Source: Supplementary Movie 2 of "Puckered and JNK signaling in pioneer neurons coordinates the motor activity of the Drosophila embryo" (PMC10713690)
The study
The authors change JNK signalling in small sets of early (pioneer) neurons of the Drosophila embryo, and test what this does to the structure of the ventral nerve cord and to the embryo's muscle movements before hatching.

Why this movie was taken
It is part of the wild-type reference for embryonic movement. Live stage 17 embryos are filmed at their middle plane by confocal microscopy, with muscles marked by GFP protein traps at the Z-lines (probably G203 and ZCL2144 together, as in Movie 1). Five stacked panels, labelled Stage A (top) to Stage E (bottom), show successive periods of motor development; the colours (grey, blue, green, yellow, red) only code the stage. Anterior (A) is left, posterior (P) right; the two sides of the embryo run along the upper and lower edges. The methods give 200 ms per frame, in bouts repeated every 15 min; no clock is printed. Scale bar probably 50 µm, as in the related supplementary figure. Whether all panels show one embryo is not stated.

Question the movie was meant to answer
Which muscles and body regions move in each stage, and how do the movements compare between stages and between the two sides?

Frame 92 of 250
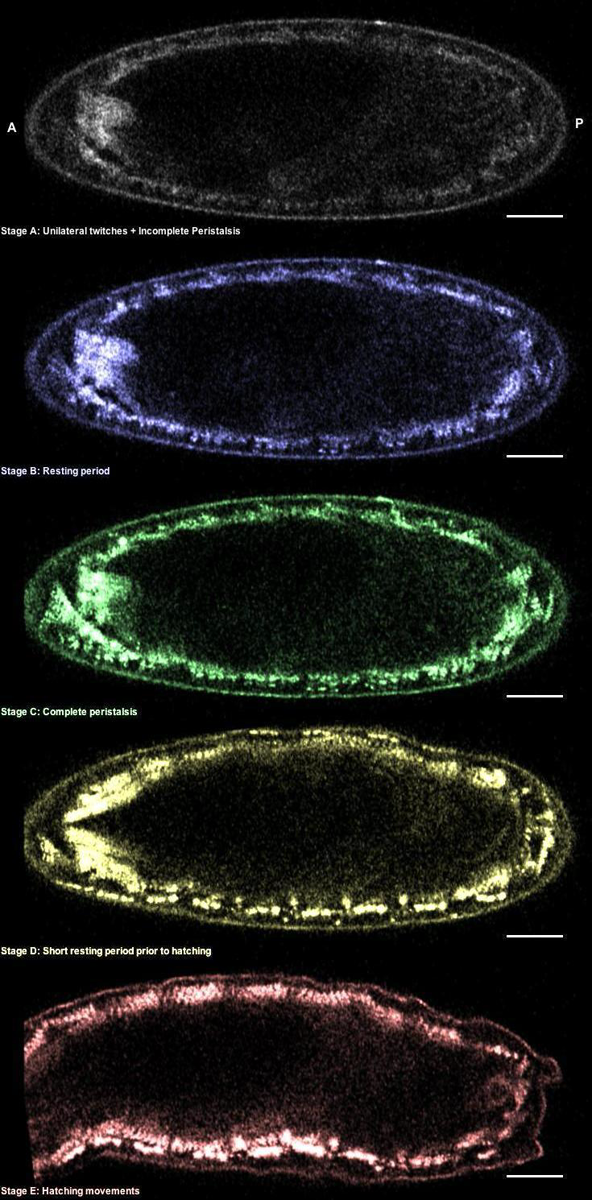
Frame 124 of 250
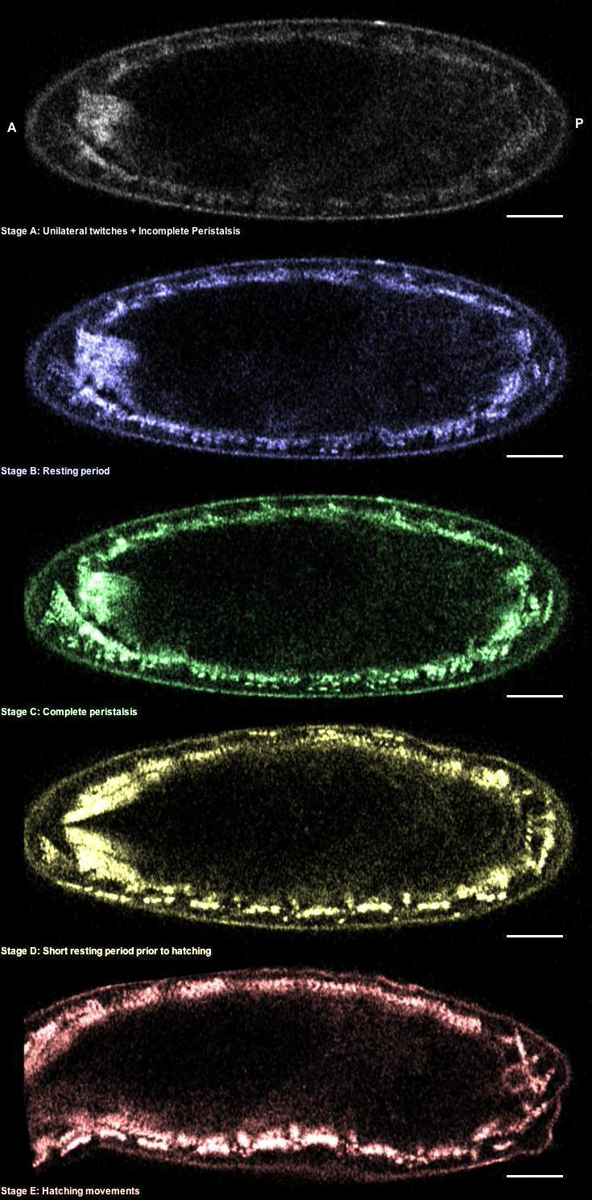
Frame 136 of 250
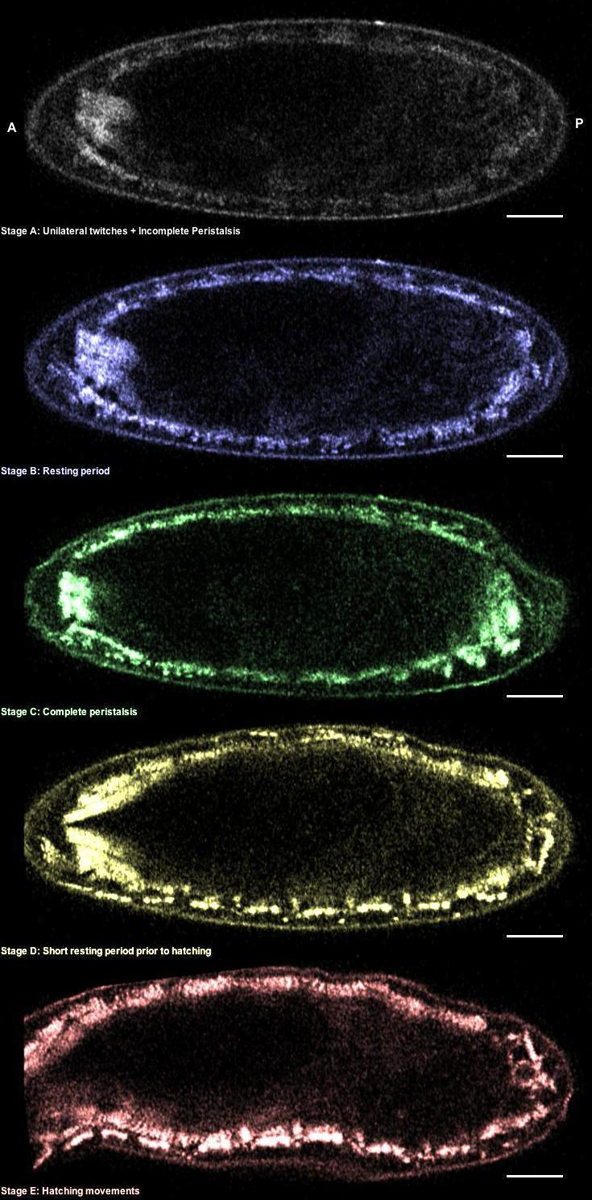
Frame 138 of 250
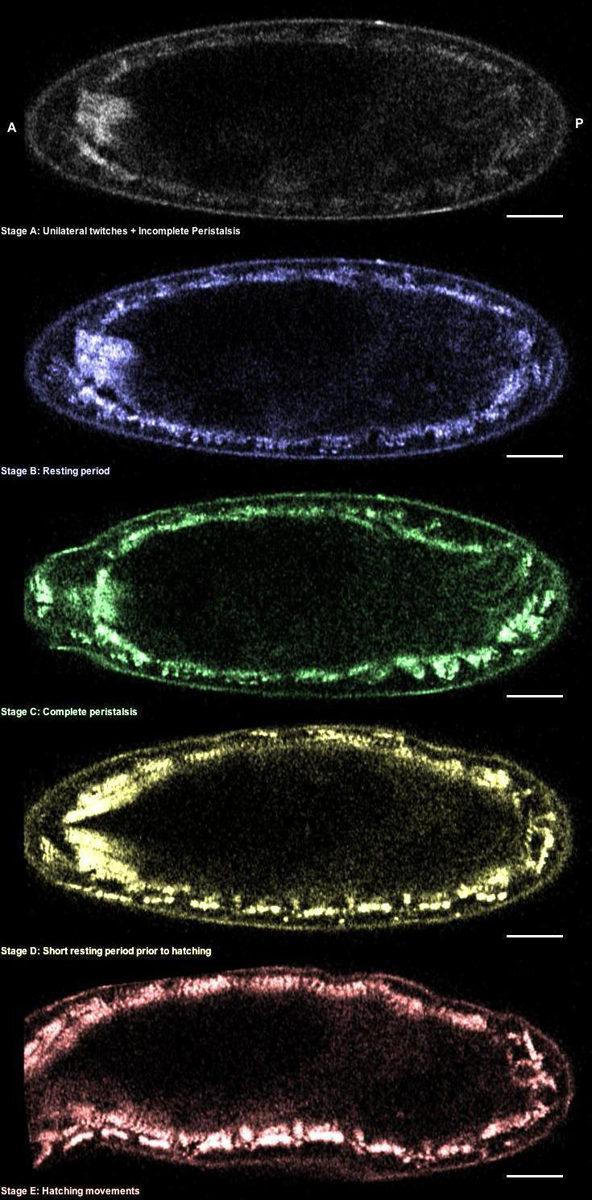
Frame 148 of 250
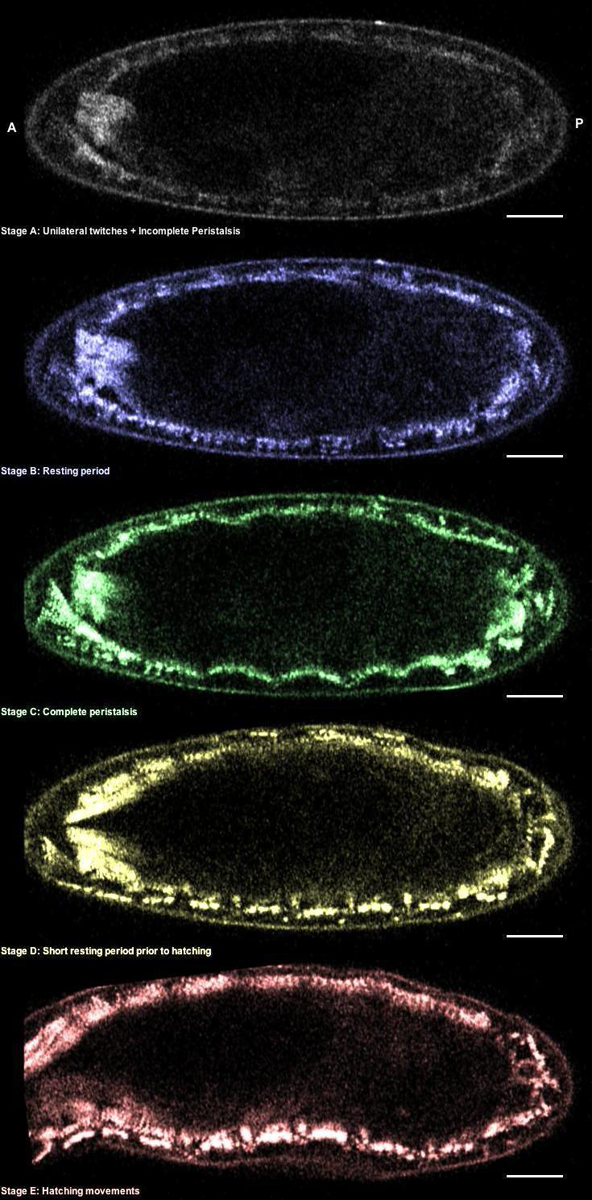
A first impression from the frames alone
Head movement repeatedly comes just before tail shortening, with a quiet trunk between. Seen: in C the head collapses at frame 134 and the tail shortens by 136; the head moves at 168 and the tail shortens at 169. In A the head skews at 80 and lower tail muscles twitch at 81-82; the head swings at 141-143 and tail muscles on both sides bunch at 145-148. The lag is about 0.2-0.8 s at the stated rate, and no constriction crosses the trunk. Known: larval forward waves are usually described as starting at the tail. Inference: a descending signal, a shared trigger or fluid coupling may link the two ends before segment-to-segment waves mature. Counter-evidence: several head movements have no tail response (A 33-40, C 192-206), and A's tail twitches at 182 and 220 without a noted head lead, so chance is possible.

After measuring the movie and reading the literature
Head-then-tail twitches do not skip the trunk
In this movie of a fly embryo before hatching, head movement sometimes comes just before tail movement, but in the earliest stage this is no more frequent than chance (2 of 13 head movements), and in the later stage some of the trunk moves by the time the tail does (7 of 7 pairs), so a link that skips the trunk is not shown.

Two tests that matter most could not be passed. The movie does not resolve travel from head to tail in any of the seven stage C pairs, and nothing here records neural activity, so the cause of any pairing is untested.

Before hatching, a fly embryo twitches, rests, and then makes waves of contraction in both directions. The first reader proposed that head movement repeatedly comes just before tail shortening, with a quiet trunk between, suggesting a signal linking the two ends.

Three of the four named moments show head before tail. In stage C the head moves at 134 and the tail at 135-136; in stage A the head moves at 80 and 141-144, and the tail peaks at 81 and 146. The fourth, 168-169, does not: head, trunk and tail are all raised at 168.

The trunk is not quiet in stage C. It moves at 135-136 by up to about 14 pixels per frame after almost no motion at 132-133. By the time the tail starts, some trunk region is raised in seven of seven pairs, six above the onset rule. Some measurements favour the first reader: at 78 and 134 the head moves alone for one frame, mid-trunk is relatively less active than the tail at 135, and in stage A the trunk stays low at 145-148.

In stage A, 2 of 13 head onsets precede a tail onset within four frames, as chance predicts (2.1); in stage B, 0 of 10. In stage C, 7 of 13 do, against 3.2 shuffled and 3.9 with local jitter, p=0.04-0.07 across thresholds without correction. Head and tail activity do cluster there: 11 of 13 within four frames in either order, against 6.2 shuffled. Correlation peaks at zero lag in all three panels.

The best account is that stage C pairs belong to contractions involving the trunk, either fast waves or near-synchronous shortening, and stage A pairs are chance neighbours. One pair, 14-15, looks tail-to-head by eye. The movie holds 250 frames where Methods describe 1000 per acquisition, so frames may have been dropped and the lag in seconds is unsafe. Some abrupt steps may be cuts.

The two source figures showing wild-type movements count head movements and wave directions separately, without relative timing; figures of altered embryos and the peer review were not opened. The nearest work links front-end activity to backward waves in larvae. What remains is a weak head-first tendency in one panel, to be tested on full-rate recordings of several embryos.

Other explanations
1. Descending signal or shared trigger that reaches the tail while skipping the trunk (about 5%). For: head alone moves at 78 and 134; 7 of 13 head-first in C; trunk low at 145-148 in A; mid-trunk relatively low at 135. Against: trunk active in 7 of 7 C pairs by tail onset; no excess in A (2 of 13) or B (0 of 10). Untested: neural activity.

2. Hydrostatic or mechanical coupling (about 40% that it contributes; can coexist with the others). For: zero-lag correlation in A, B and C; head-trunk correlation 0.76 in A and 0.71 in C. Against: it does not give a one-frame lead by itself, nor the tail shortening held from about 139 to 152 and followed by a tail-to-head wave at 153-158. Untested: mechanics.

3. Cuts between bouts (about 35% that some C steps, such as 50/51, are cuts; low for 134-138, which has transitional frames). For: one-frame lasting change of the whole pattern and block structure. Against: at 79, 169 and 182 the head also moves in neighbouring frames. Untested: raw data.

4. Trunk wave out of this plane: not excluded; would support the ordinary-wave reading.

5. Activity merely bunched late in C (about 30% that it explains the excess). For: p rises from 0.008 to 0.04-0.07 with local jitter. Against: it does not vanish.

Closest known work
Nearest: PMC4637366 (opened, passages). In isolated larval nerve cords backward waves begin in anterior segments; 19% of asymmetric activity (thorax and front abdomen) goes with backward waves against 2.6% with forward waves; in crawling larvae asymmetry occurs in 63% of backward and 11% of forward waves; synchronous activity of distal segments can occur with no wave after it. Same: front-end activity goes with head-to-tail activity. Differs: larva, not embryo; no head-tail pairing with quiet trunk.

PMC10713690 (opened, passages): source; head movements and both wave directions counted separately.
PMC3631234 (opened, passages): embryonic movements begin asynchronous; complete waves of about 10 s mature to about 1 s.
PMC3616270 (opened, passages): forward larval waves start with simultaneous contraction of the most posterior segments; 1.39 s.
PMC3156121 (opened, passages): head sweeps and peristalsis as separate programs in larvae.
PMC10409504 and PMC9018013: abstracts only.

Left as new: only the weak head-first tendency in one stage C panel, 7 of 13.

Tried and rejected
Optical flow returned no output; block matching was used, but its dim-panel A values are noisy (trunk medians 1.5-2.1 px), so A rests on intensity change. Circular shift in C (p=0.008) is inflated by bunched activity; local jitter used as well. Calibrating frame rate by event duration failed: no event detected in Movie 3, 7 runs in Movie 2 A. No duplicated frames found. The claim that all C pairs are backward waves was dropped: 0 of 7 have resolved head-to-tail travel and 1 of 7 looks tail-to-head. 'Already known' was also dropped, since no paper read shows this pairing; 'not real' refers to the claimed link with a quiet trunk, not to the movements. Eight searches found no embryo head-tail coupling paper; they cover openly licensed titles and abstracts only.

